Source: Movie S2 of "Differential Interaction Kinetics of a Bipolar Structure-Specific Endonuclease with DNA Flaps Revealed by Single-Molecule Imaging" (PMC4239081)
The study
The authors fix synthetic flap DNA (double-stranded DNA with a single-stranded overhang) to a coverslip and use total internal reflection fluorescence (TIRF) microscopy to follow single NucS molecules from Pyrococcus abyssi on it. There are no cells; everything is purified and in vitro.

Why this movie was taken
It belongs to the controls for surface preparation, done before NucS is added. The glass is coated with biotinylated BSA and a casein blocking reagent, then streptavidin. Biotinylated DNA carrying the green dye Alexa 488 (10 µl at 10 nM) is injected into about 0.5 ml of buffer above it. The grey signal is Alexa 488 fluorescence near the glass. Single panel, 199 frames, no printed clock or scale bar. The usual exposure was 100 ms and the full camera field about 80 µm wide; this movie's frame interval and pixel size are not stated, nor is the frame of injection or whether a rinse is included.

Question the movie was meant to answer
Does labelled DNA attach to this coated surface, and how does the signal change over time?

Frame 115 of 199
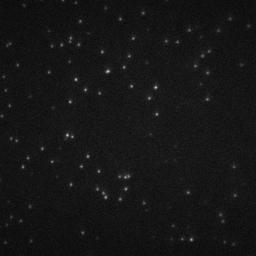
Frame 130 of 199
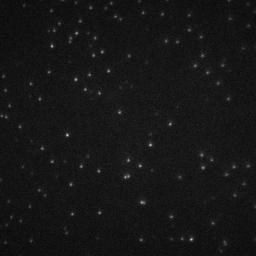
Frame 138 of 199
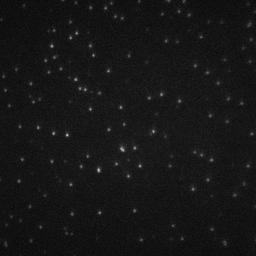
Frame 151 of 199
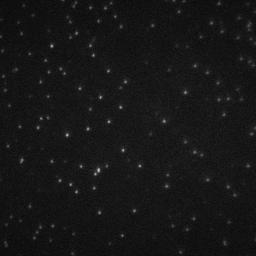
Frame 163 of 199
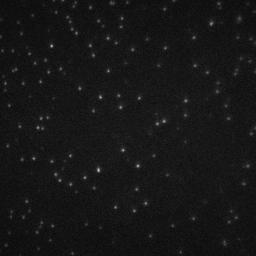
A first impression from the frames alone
The brightly lit centre becomes depleted of visible DNA as the plateau sets in. Visible particles in the centre keep up with the field early and then fall behind. My by-eye close-up counts (uncertain by about 3), against an even share of the field totals in the notes, are about 12 against 9 at frame 73, 12 against 14 at 94 and 22 against 23 at 115. They become about 26 against 31 at 138, 20 against 33 at 163, 25 against 34 at 183 and 25 against 35 at 199. Particles are brightest and easiest to detect in the centre, so detection bias should work against this deficit. Inference: even capture plus light-driven loss gives even density while arrivals dominate, then density proportional to lifetime at the plateau. The pooled loss rates in the notes, 3.2% per frame at dim corners and 4.8% near the centre, predict a ratio near 0.67, close to the late ratios of about 0.6-0.75. This would support bleaching over release, which should not depend on light. Uneven delivery or coating remains possible.

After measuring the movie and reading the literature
Brighter laser light hides attached DNA faster
In one movie, glowing DNA landed roughly evenly on glass but disappeared from view faster where the laser was brighter, most likely because its dye burned out, leaving about half as many visible spots in the brightest fifth of the picture as in the dimmest.

Three decisive tests cannot be run on this material: an unexposed neighbouring field, other laser powers, and a second dye. What follows shows light-dependent disappearance in one movie of one field. That the dye bleaches while the DNA stays attached is inferred.

Biotinylated DNA carrying Alexa 488 lands on streptavidin-coated glass under continuous laser light. I tracked 620 spots of at least three frames and mapped the light from their integrated brightness. It falls to about half at the mid-edges and a quarter at the corners. In five equal areas ordered by light, late mean counts run 37, 30, 30, 20, 19 from dim to bright. At frame 197 the brightest fifth holds 16 of 135 spots, with 27 expected. Dim spots are harder to find, so detection works against this.

The difference lies mainly in loss. Of 608 tracks with known starts, 485 ended, at a rate scaling as light to the power 0.96 (95% 0.66-1.26); none of 1000 shuffles matched it, and both halves of the movie and field agree. Arrivals are close to even (p=0.27), although the two brightest zones are slightly low, 217 against 243 (p=0.031, chosen afterwards). Even arrivals with proportional loss reproduce the late counts; constant loss does not (p=0.002).

The first reader's account needs changes. The deficit is already present over frames 91-120. There is no real plateau: arrivals and counts still climb at the end. Loss is also not one simple rate. It is faster in the first half second and slower in survivors than the light map predicts, so blinking, mixed dyes or brief visits probably contribute. Once that first half second is past, loss still follows light (0.92, 0.54-1.30), with a light-independent part fitting near zero.

At 10 frames per second, pooled loss is 0.49 per second, agreeing with the 2.0 s bleaching time given in the text for labelled NucS. The plotted curve in Fig. 3a looks slower, about 7 s, so this agreement is only moderate support. Rinsing is reported not to change the DNA count.

The paper does not report the hollow and describes its illumination as homogeneous. Fig. S2b shows no hollow obvious by eye but could not be counted. Movie S1 is too sparse to test it. The nearest paper opened, on flat-top TIRF for DNA-PAINT, already documents faster central bleaching. What remains new is only this density pattern during loading. A practical inference is that counting DNA while the laser is on undercounts it, most of all in the centre; whether that affected the published rates is unknown, as the authors select a region and rinse first.

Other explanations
Lower capture in the bright area (coating, delivery, site damage): arrival exponent -0.15 +- 0.13 overall, -0.02 +- 0.23 early, -0.20 +- 0.15 late, with the p=0.031 bright-zone deficit above. A minor contribution is allowed and even plausible; as main cause about 3%, because -0.91 is far outside this range.

Spontaneous, light-independent release: should not follow light. Excluded as the cause of the hollow (<2%), but some early loss of this kind cannot be excluded. Non-specific spots in S1 are short but few: 57 tracks against 778 here, in a separate preparation.

Light-driven breakage or release of DNA instead of dye bleaching: gives the same pixels; about 4%. Not needed, as Alexa 488 bleaching at the stated rate is enough.

Detection bias or broken tracks: dim spots are harder to find and would break up more, both opposite to the result; thresholds 0.3, 0.4, 0.5 agree. About 1%.

Chance: count test p=0.002, hazard 0 of 1000 shuffles. Under 1%.

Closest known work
PMC6426843 (opened, passages; flat-top TIRF for DNA-PAINT, 2019) is nearest. Same: Gaussian TIRF light bleaches bound dye-DNA faster at the centre and visible times lengthen outward. Differs: reversible imager strands on origami; its radial change in event number is missed detection at the dim edge, opposite in sign to this hollow. Left as new: only the density hollow during one-way loading, and its size in this movie.
PMC8144377, PMC8914601, PMC11236984 (abstracts only): uneven Gaussian illumination harms quantitative TIRF or localisation work; no hollow mentioned.
PMC4239081 (source, opened): states a single bleaching time and homogeneous illumination.

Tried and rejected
Peak-height light map: left a left-right residual in loss; right-hand spots are slightly blurred (sigma 1.18 vs 1.08), so integrated flux was used, which fits 4-5 log units better. This choice was made after seeing the residual, but the peak map also gives 0.84 (0.56-1.12). Background light map: usable only with an assumed camera offset. Repeat arrivals at one place: 80 of 620 against about 61 by chance, no trend to the centre. Drift, repeated frames and threshold choice do not explain it. A sharp onset at 115, a true plateau and single-exponential loss were all rejected. Movie S1 too sparse.

